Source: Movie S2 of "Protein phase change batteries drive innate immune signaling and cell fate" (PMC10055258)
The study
The authors examine how death fold domains, protein modules that can self-assemble, carry signals in innate immunity and programmed cell death. They use yeast assays and light-controlled proteins in human cells.

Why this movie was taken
It shows one of two light-controlled versions of the apoptosome, a cell-death complex, compared in living HEK293T cells. Top (magenta): opto-NLRC4, the CARD domain of NLRC4 fused to the far-red fluorescent protein miRFP670nano and to Cry2, which clusters under blue light. Bottom (red): the same field, showing caspase-9 with its own CARD replaced by that of caspase-1, tagged with mScarlet-I and induced with doxycycline. Cells received one minute of blue (488 nm) light and were then followed without it. Spinning-disk confocal, 60x objective. The printed clock runs from -1.0 to 21.0 min; zero is presumably the start of the blue light, but this is not stated. Scale bar 10 µm.

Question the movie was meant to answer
How are the two proteins distributed in the cells before, during and after a brief blue-light stimulus, and does this change over time?

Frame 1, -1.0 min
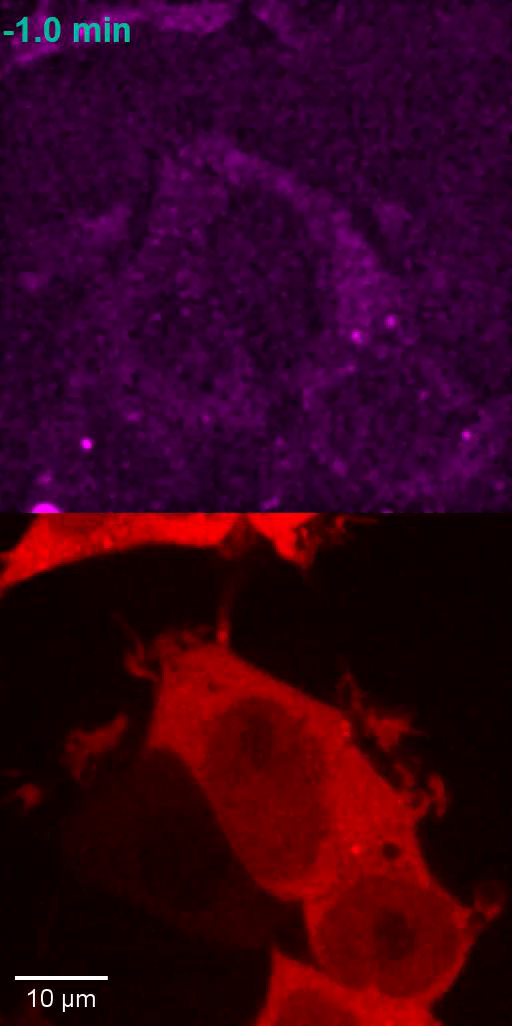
These HEK293T cells carry a rebuilt apoptosome. In the natural version, cytochrome c released from mitochondria makes Apaf-1 assemble into a wheel that gathers procaspase-9 through CARD-CARD contacts, and crowding activates the protease. Here Cry2 clustering under blue light takes over the trigger, the NLRC4 CARD acts as the seed, and caspase-9 carries the caspase-1 CARD. In other work, NLRC4's CARD can nucleate caspase-1 CARD into filaments, so a seed might convert the whole caspase pool. In other cells, small Cry2 clusters came apart within about ten minutes in the dark, although large ones could last an hour (PMC5601944). The brief pulse therefore tests whether assembly sustains itself once the trigger is gone.

Before the light, the caspase-9 chimera is largely soluble: it fills the cytoplasm smoothly, is weaker in the nucleus and weakest in what are probably nucleoli. Its level differs between cells, one of which is very dim. Opto-NLRC4 is faint, cytoplasmic and diffuse, with a few puncta. One punctum in the central cell coincides with a small caspase-9 spot, perhaps a pre-existing co-cluster or an autofluorescent lysosome; either way it has not drawn down the surrounding pool. The cells look viable, spread and bearing thin protrusions, with no obvious shrinkage or apoptotic blebbing.

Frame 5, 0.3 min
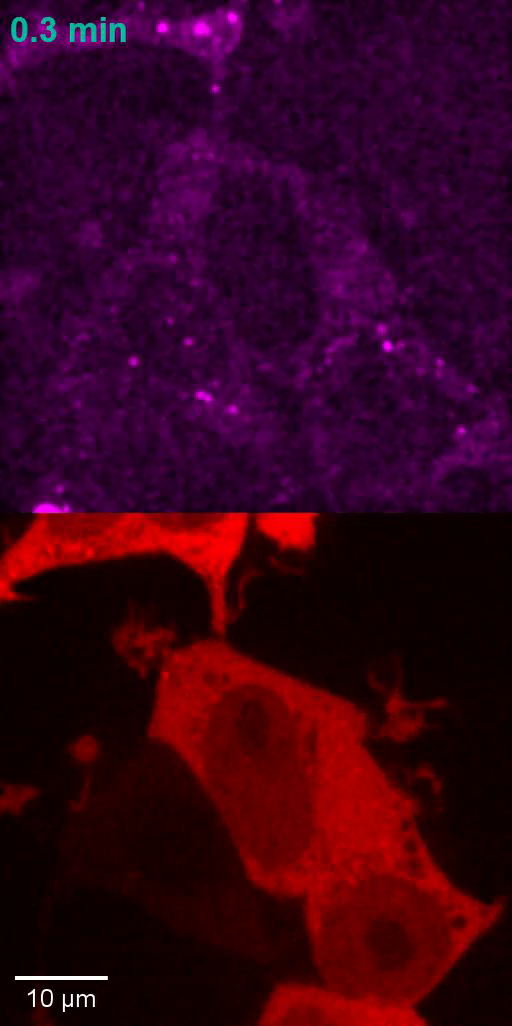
Opto-NLRC4 is probably beginning to cluster, while its caspase-9 partner is still almost entirely soluble. If zero marks the start of the light, the cells have had about twenty seconds of it, and photoexcited Cry2 oligomerises within seconds. Small opto-NLRC4 puncta become more numerous in the cytoplasm, including in the cell with very little caspase-9, so seed clustering does not appear to need much effector. Individual puncta come and go between frames, probably by drifting through the thin optical section, so the increase is still modest.

The caspase-9 chimera keeps its smooth cytoplasmic fill and weaker nuclear signal, so any recruitment so far is too small to draw down the pool. The earlier caspase-9 spot in the central cell is no longer visible, which argues against a fixed, growing seed there. Rounded compartments that exclude the protein, probably vesicles or vacuoles, become more evident near the cell edges, while protrusions keep remodelling, as in living cells.

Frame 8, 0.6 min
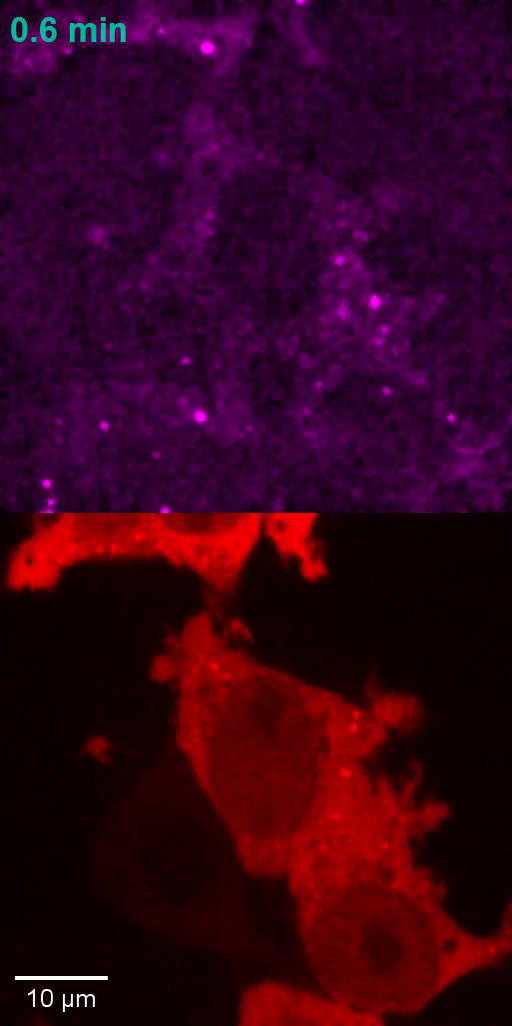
Opto-NLRC4 clusters keep multiplying under the light, while recruitment of caspase-9 is still slight at most. In the central caspase-rich cytoplasm about ten seeds now stand out, against about five at 0.3 min. Small caspase-9 spots appear over the same seconds, first beside the nucleus and then through the cytoplasm, and the cell above also has spots, some of them present earlier. Two caspase-9 spots coincide with seeds, as expected if clustered NLRC4 CARDs capture the caspase-1 CARD. Most others lack a clear partner, perhaps because small clusters move between exposures or carry too little seed to detect, or because they are unrelated structures. The smooth cytoplasmic fill is as bright as before to within a few per cent, so nearly all caspase-9 is still unassembled. With the light presumably still on, light-held recruitment cannot yet be told from self-sustaining polymerisation.

Cell margins look abruptly more ragged, and the bridge to the upper cell fades. Since all the cells change together, a focal shift is likelier than apoptotic blebbing. The same shift may bring other spots into view, so the new caspase-9 spots are weak evidence of assembly by themselves.

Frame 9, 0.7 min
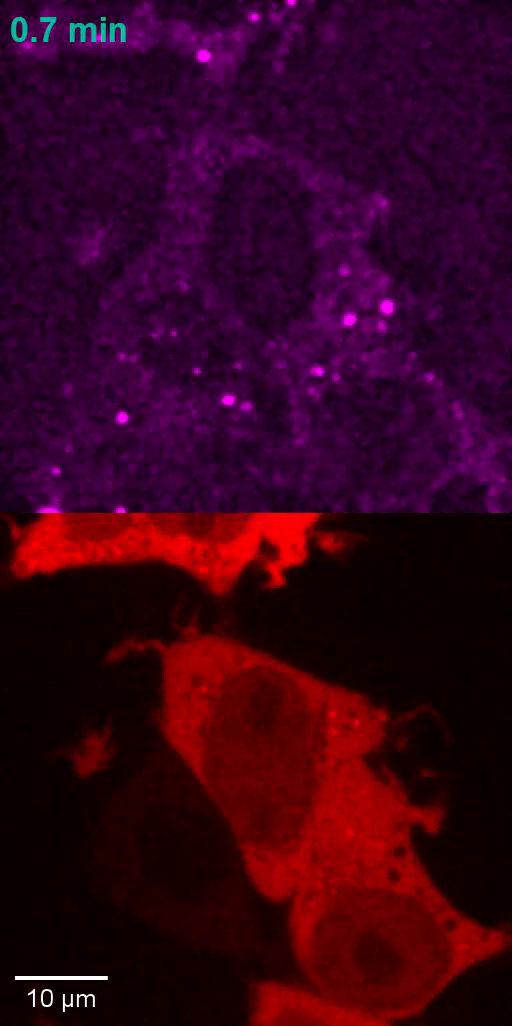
Opto-NLRC4 clusters remain prominent, but the caspase-9 chimera has not followed them into a growing assembly. Several opto-NLRC4 puncta look brighter in the cytoplasm where the two central cells meet, and others lie in the caspase-9-poor cell, as expected if photoexcited Cry2 gathers the seed whether or not much effector is present. The remaining diffuse opto-NLRC4 lies around a darker nucleus, so most of it appears cytoplasmic.

The central cell's caspase-9 spots are fewer, persisting mainly beside the nucleus. One prominent seed appears to overlie a faint caspase-9 spot, but the brightest one has no obvious partner. In about six seconds the margins have also become smooth again, thin protrusions are back and vesicle-like voids are clearer, so the optical section probably moved to another depth. Many of the spots at 0.6 min may therefore have been structures at another level. The smooth cytoplasmic fill shows no bulk depletion, and rapid recovery of the margins argues against apoptotic blebbing.

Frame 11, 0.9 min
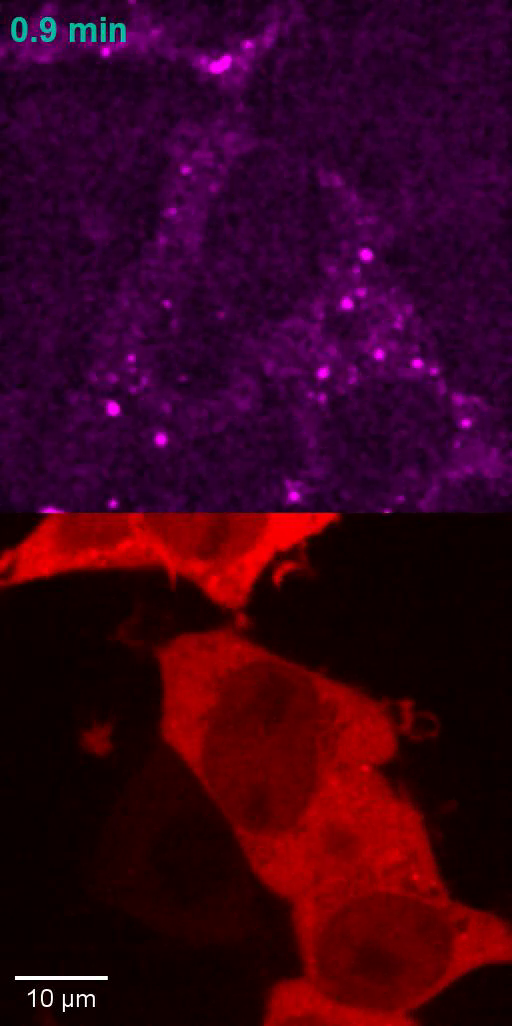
The caspase-9 chimera is probably being recruited to some opto-NLRC4 clusters, but only in small amounts. In the central caspase-rich cytoplasm about eighteen seeds now stand out, and some four of them carry a small caspase-9 spot, more than random overlap would give. One of these pairs, near the lower cell's edge, was already visible about six seconds earlier. This fits clustered NLRC4 CARDs capturing the caspase-1 CARD. Other seeds lack a clear partner, perhaps because they hold too little caspase-9 to stand out from the soluble pool.

Opto-NLRC4 also gathers into a brighter cluster at the upper cell's tip, and it remains punctate in the caspase-poor cell, where no caspase-9 spots are evident. Smooth cytoplasmic caspase-9 persists undiminished, so there is no runaway polymerisation yet. By contrast, in the companion movie with opto-APAF1 and caspase-9 carrying its own CARD, a highlighted caspase-rich cell loses about half its diffuse signal to clusters by this point in the pulse. Too few seeds or weaker recruitment could explain the difference. If zero marked light onset, the pulse is nearly over, and whether the assemblies persist in the dark is still untested. The cells keep their shape and remodel their protrusions.

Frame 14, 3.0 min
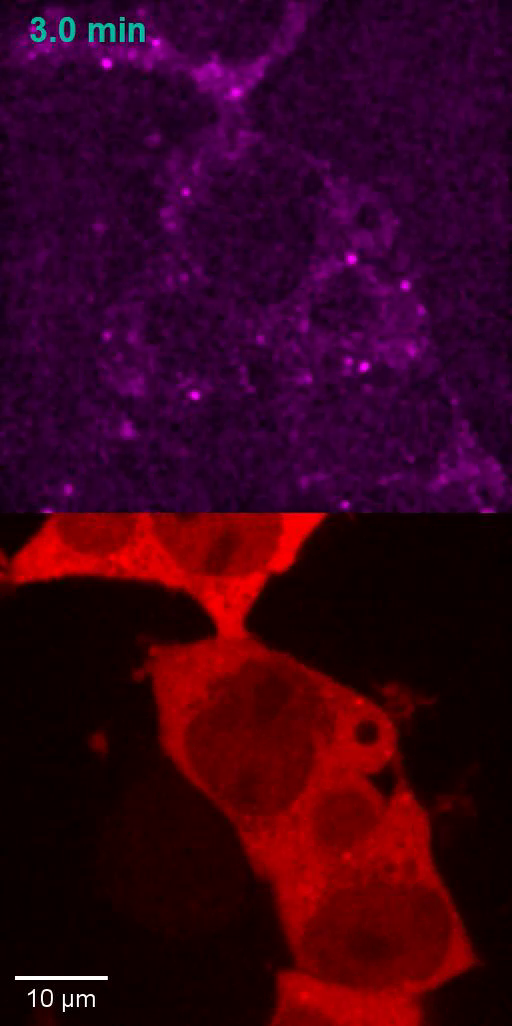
Opto-NLRC4 clusters outlast the light so far, and caspase-9 has not taken over assembly. At 1.0 and 2.0 min seeds are as numerous as at the end of the pulse, and four or five in the central caspase-rich cytoplasm carry caspase-9. At 3.0 min fewer bright seeds are in view and only one clear pair remains. Cry2 reverting in the dark would do this, but a single low frame could equally come from clusters drifting out of the section. Diffuse opto-NLRC4 is undiminished, so the fluorophore has not simply bleached, and the soluble caspase-9 pool is unchanged.

The caspase-poor cell changes abruptly. Until 2.0 min it is spread and shows a nucleus that excludes both proteins; by 3.0 min it is a rounder profile about 17 µm across, evenly filled with both. It may be rounding for mitosis with its nuclear envelope opening, or the section may now pass above its nucleus. Early death is possible too, but it shows no blebs.

In the central cell a small, completely dark hole, probably a vacuole, widens near the edge. A separate compartment about 6 µm wide, clear from 1.0 min, holds caspase-9 at a nucleus-like level and little opto-NLRC4. The lower cell withdraws its side extension and the upper cell's bridge thickens, without shrinkage.

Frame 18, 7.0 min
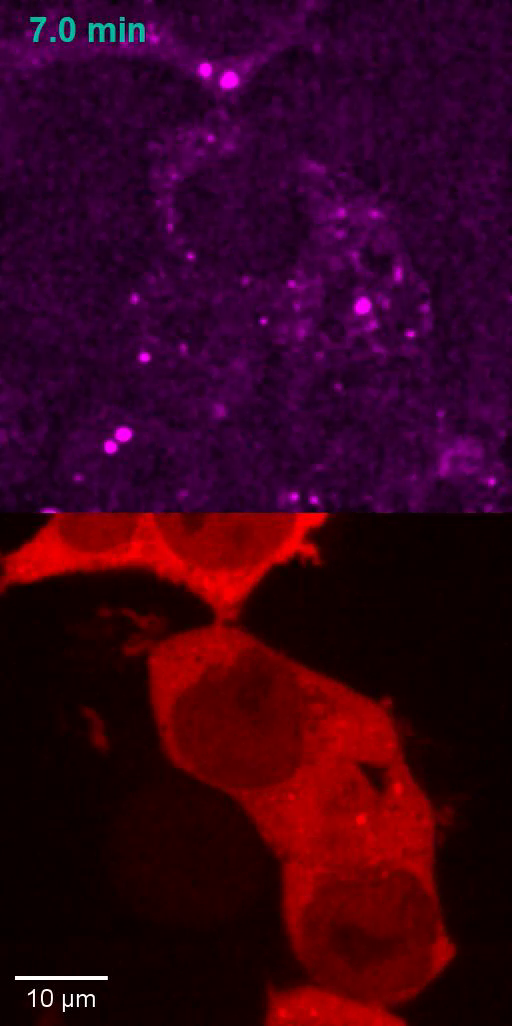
Opto-NLRC4 clusters persist in the dark and some grow, instead of dissolving. Puncta are numerous again at 4.0 min, so the low count at 3.0 min was transient and most simply reflects which clusters lay in the section. At 6.0 and 7.0 min the central caspase-rich cytoplasm holds about as many seeds as at the end of the pulse, and the largest there is bigger than any seen at that time. Large ones also stand at the upper cell's tip and just outside the caspase-poor cell, where two big clusters touch at 6.0 min but are separate again a minute later, so fusion is not shown. Cry2 reversion alone should not enlarge clusters. NLRC4 CARD contacts may hold them and capture more seed, although slow reversion, the avidity of large Cry2 clusters (PMC5601944) and focus changes also matter.

The caspase-9 chimera now pairs more convincingly with seeds: in the central cytoplasm, two bright spots and some fainter ones coincide with opto-NLRC4 puncta. Yet the soluble pool remains, so recruitment looks limited, perhaps by the amount of seed, and not self-propagating.

The caspase-poor cell stays round, without visible nuclear exclusion. The bridge below the upper cell narrows and small protrusions appear along its edge, but the caspase-rich cell bodies neither shrink nor bleb overtly.

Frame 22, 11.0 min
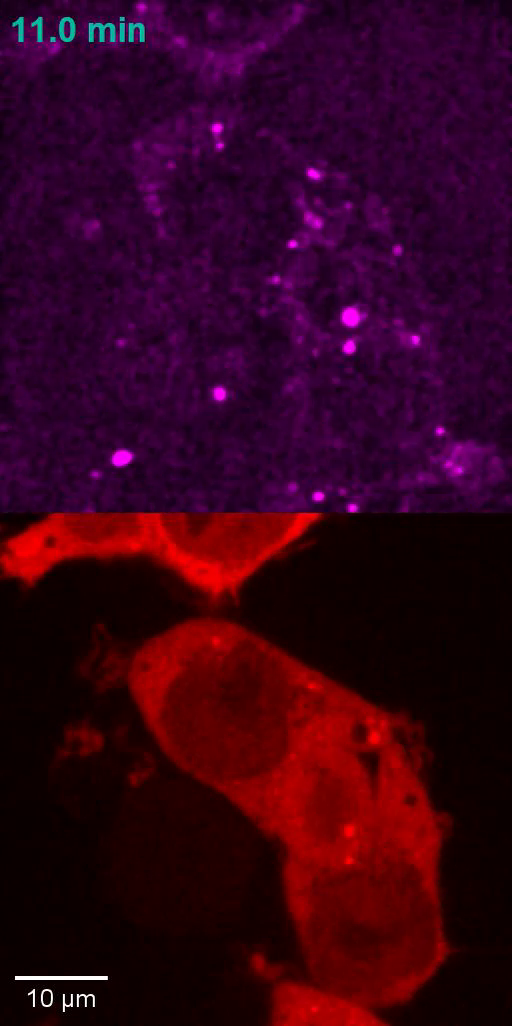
Caspase-9 is now held at opto-NLRC4 seeds about ten minutes after the pulse should have ended, so at least some co-assemblies outlast their trigger. Seven to nine pairs stand out in the central cells at 10.0 and 11.0 min. Two bright caspase-9 spots between the central nuclei overlie the two largest seeds there, and another pair appears near the upper margin of the central cell by 10.0 min and is still there at 11.0. An equally bright caspase-9 spot beside a void at the cell's edge has little seed, so pairing is not universal. In the companion opto-APAF1 movie, which uses the same pulse, fewer than a tenth of the clusters remain by 11 min. NLRC4 CARD contacts therefore probably stabilise these seeds against Cry2 reversal. Even so, the caspase-9 spots stay small and the cytoplasm remains filled, which argues against conversion of the whole pool.

Just outside the caspase-poor cell, the two neighbouring seeds form one oval cluster at 10.0 and 11.0 min. They have probably stuck together, though overlap is possible. Caspase-9 is undetectable around them, so they probably belong to a neighbour that does not express it. The upper cell's bright tip clusters vanish only in the last minute, so they more likely left the section than dissolved.

The cells' bridge thins and nearly breaks while their margins send out curled protrusions. Cell bodies do not shrink, so this is not clear apoptosis.

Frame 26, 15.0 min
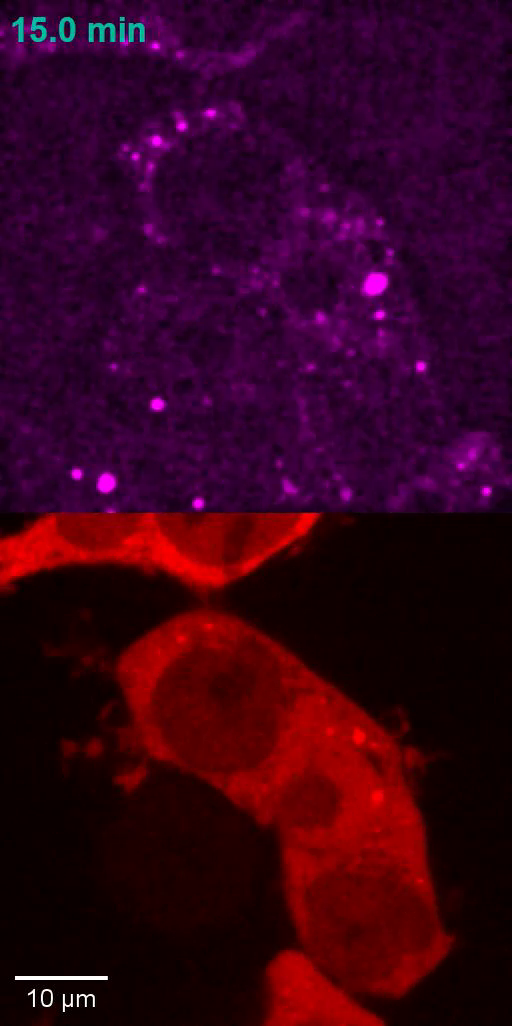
Opto-NLRC4 and caspase-9 co-assemblies keep growing and spreading through the cytoplasm long after the pulse should have ended. The two paired seeds between the central nuclei remain separate at 12.0 min. From 13.0 min one dominant seed is seen, with one caspase-9 spot on it; the two travel together, which makes chance overlap unlikely. The bright area of this seed enlarges by about two thirds between 13.0 and 15.0 min, and it ends oval. It may have merged with its neighbour or gained protein, though the smaller seed could also have left the section. Clusters are not yet fewer: the central cells show more seeds at 15.0 than at 11.0 min. New pairs line the upper cytoplasm of the central cell, so recruitment is not confined to one site.

The seed cluster just outside the caspase-poor cell also persists and rounds up without visible caspase-9, so growth and persistence probably need little effector. Conversely, the bright caspase-9 spot beside the void at the central cell's edge still has only weak seed signal.

The cytoplasmic caspase-9 level is unchanged, arguing against wholesale conversion. The caspase-rich cell bodies neither collapse nor bleb. A bright cluster briefly reappears at the upper cell's tip at 13.0 min, consistent with movement through the section.

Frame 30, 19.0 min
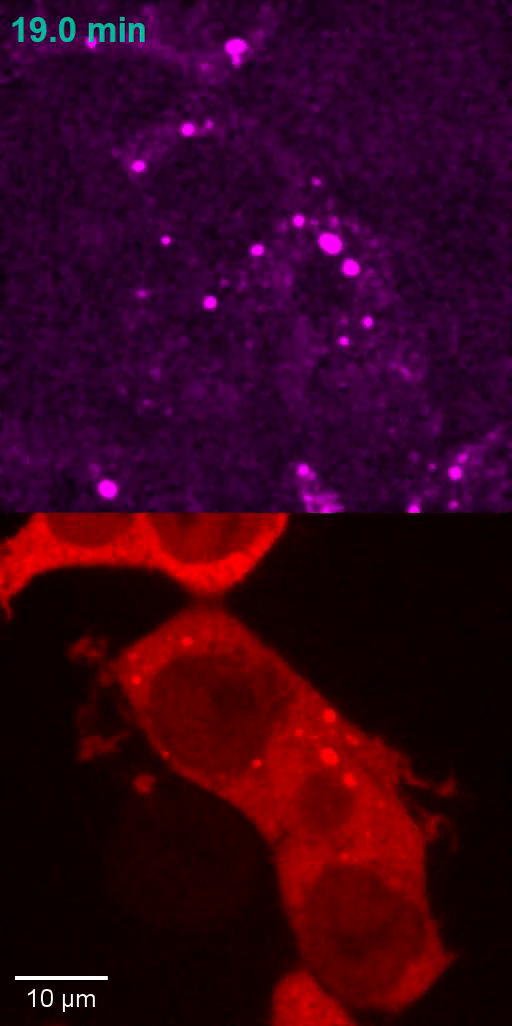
Caspase-9 recruitment is now easier to read because opto-NLRC4 sits in fewer, brighter clusters, and most of the prominent ones in the central caspase-rich cells carry a caspase-9 spot. At 19.0 min about eight to ten pairs coincide, around the upper nucleus and between the nuclei, some 18 minutes after the pulse presumably ended. Much of the fine seed scatter seen at 15.0 min has gone. Small clusters have probably coalesced or fed protein to larger ones, although focus may contribute.

Two large seeds, both carrying caspase-9 at 18.0 and 19.0 min, lie less than 4 µm apart. They stay separate, so close contact between assemblies does not quickly lead to fusion.

Seeds just outside the caspase-poor cell still lack visible caspase-9, and one bright caspase-9 spot in the central cell still lacks a bright seed. Caspase-9 still fills the cytoplasm at its starting level, consistent with limited recruitment without bulk polymerisation. The caspase-poor cell remains round and evenly filled. Protrusions are ragged, but the caspase-rich cell bodies remain intact, without clear shrinkage or widespread blebbing.

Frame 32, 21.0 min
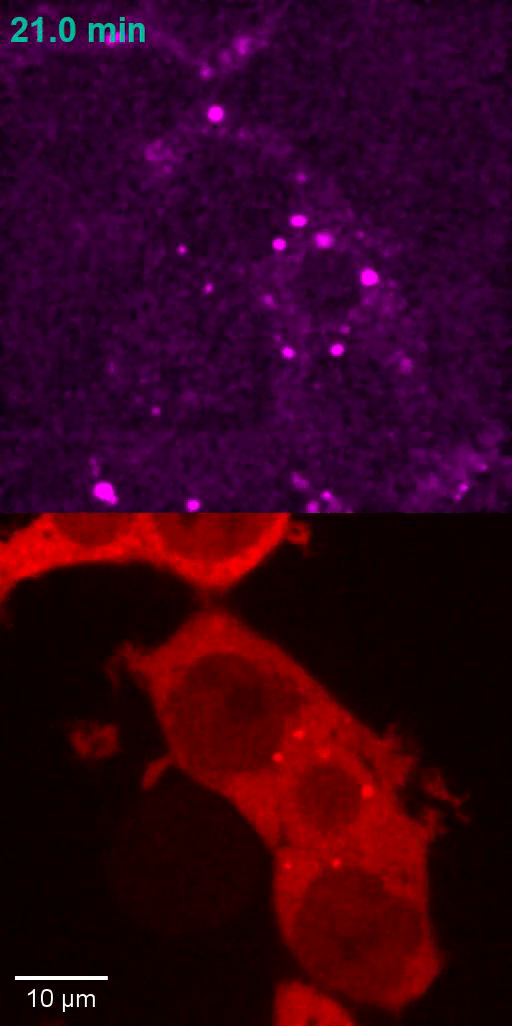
Opto-NLRC4 and caspase-9 end the movie still co-assembled, some 20 minutes after the pulse presumably ended, which supports clusters that persist without continued light. About six caspase-9 spots, some faint, coincide with seeds around the small rounded compartment and between the nuclei. The bright seed near the central cell's upper tip carries only weak caspase-9, so occupancy still differs between clusters.

The arrangement keeps changing: only one large seed is seen between the nuclei at 20.0 min, then several smaller ones surround the compartment at 21.0, so merging remains unproven. Clusters probably move through the section.

That compartment's caspase-9 signal resembles that of the nuclei, so it is probably a micronucleus, a nuclear lobe or part of another nucleus, and not a vacuole.

Caspase-9 still fills the cytoplasm at nearly its pre-light level, so recruitment looks limited and not self-propagating. The central cell draws in its side margin and the bridge thins, but without overt apoptotic collapse. The caspase-poor cell is still round, with no visible nuclear exclusion and no division or fragmentation. Caspase activity itself was not measured.

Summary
Cry2 clusters under blue light and gathers the NLRC4 CARD fused to it. The clustered CARDs can then recruit caspase-9 carrying the caspase-1 CARD; in natural apoptosomes, such crowding activates caspase-9. At -1.0 min caspase-9 was mostly soluble and opto-NLRC4 was faint with few puncta. Seeds multiplied during the pulse, with or without abundant caspase-9, and about four carried it in the central cells by 0.9 min. Fewer bright seeds were in view at 3.0 min, but they were back at 4.0, presumably in the dark, so this was no lasting loss. Caspase-9 paired with seeds more convincingly from 7.0 min, travelled with a large seed from 13.0 to 15.0 min, and seeds became fewer and brighter only after about 17 min. About six pairs remained at 21.0 min. NLRC4 CARD contacts probably hold the clusters after Cry2 reverts. The cytoplasmic caspase-9 level barely changed, so recruitment was limited and may depend on available seed. The caspase-rich cells did not visibly collapse, although caspase activity was not measured.

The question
Both proteins go from mainly diffuse to partly co-clustered, and the co-clusters outlast the presumed pulse by about 20 minutes. Compare -1.0 min (few seeds, one possible pair), 0.9 min (many seeds, about four pairs), 15.0 min (a large pair) and 21.0 min (about six pairs). Most caspase-9 remains diffuse throughout.

In the companion movie, opto-APAF1 with caspase-9 bearing its own CARD clusters much more heavily in the same minute, then loses over nine tenths of its clusters by 11 min. Cry2 alone therefore does not dictate persistence, and the CARD probably matters. Expression and cluster size also differ, however, and large Cry2 clusters can persist for an hour in the dark (PMC5601944). Few cells are seen, the section shifts, and clusters move through it, so counts and mergers are unreliable. Without an unlit or Cry2-only control, the movie cannot prove that light caused every cluster or that CARD polymerisation sustains them.

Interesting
Seeds just outside the caspase-poor cell enlarge and persist where caspase-9 is undetectable (15.0, 21.0 min), probably in a non-expressing neighbour. NLRC4 CARD may therefore hold together without its effector. I am moderately confident; doxycycline-free cells and a polymerisation-dead CARD would test this.

The caspase-poor cell loses its spread shape and its nuclear exclusion of both proteins between 2.0 and 3.0 min, and stays round to the end. It may have entered mitosis, or the section may have moved above its nucleus; early death is less likely without blebs. My confidence is low; a DNA label and a three-dimensional stack would decide.

Caspase-9 occupancy differs between clusters. A bright spot from 11.0 to 15.0 min has little seed, while the upper seed at 21.0 min carries little caspase-9. Some caspase-1 CARD may assemble beyond its seed, or the unpaired spot may be a lysosome. A lysosomal marker and photobleaching recovery could distinguish these.

A rounded compartment about 6 µm wide, clear from 1.0 min, has nucleus-like caspase-9 signal and is surrounded by co-clusters at 21.0 min. It could be a micronucleus or nuclear lobe with clusters in the narrow cytoplasm around it. I am unsure of its identity; DNA and lamin labels would help.

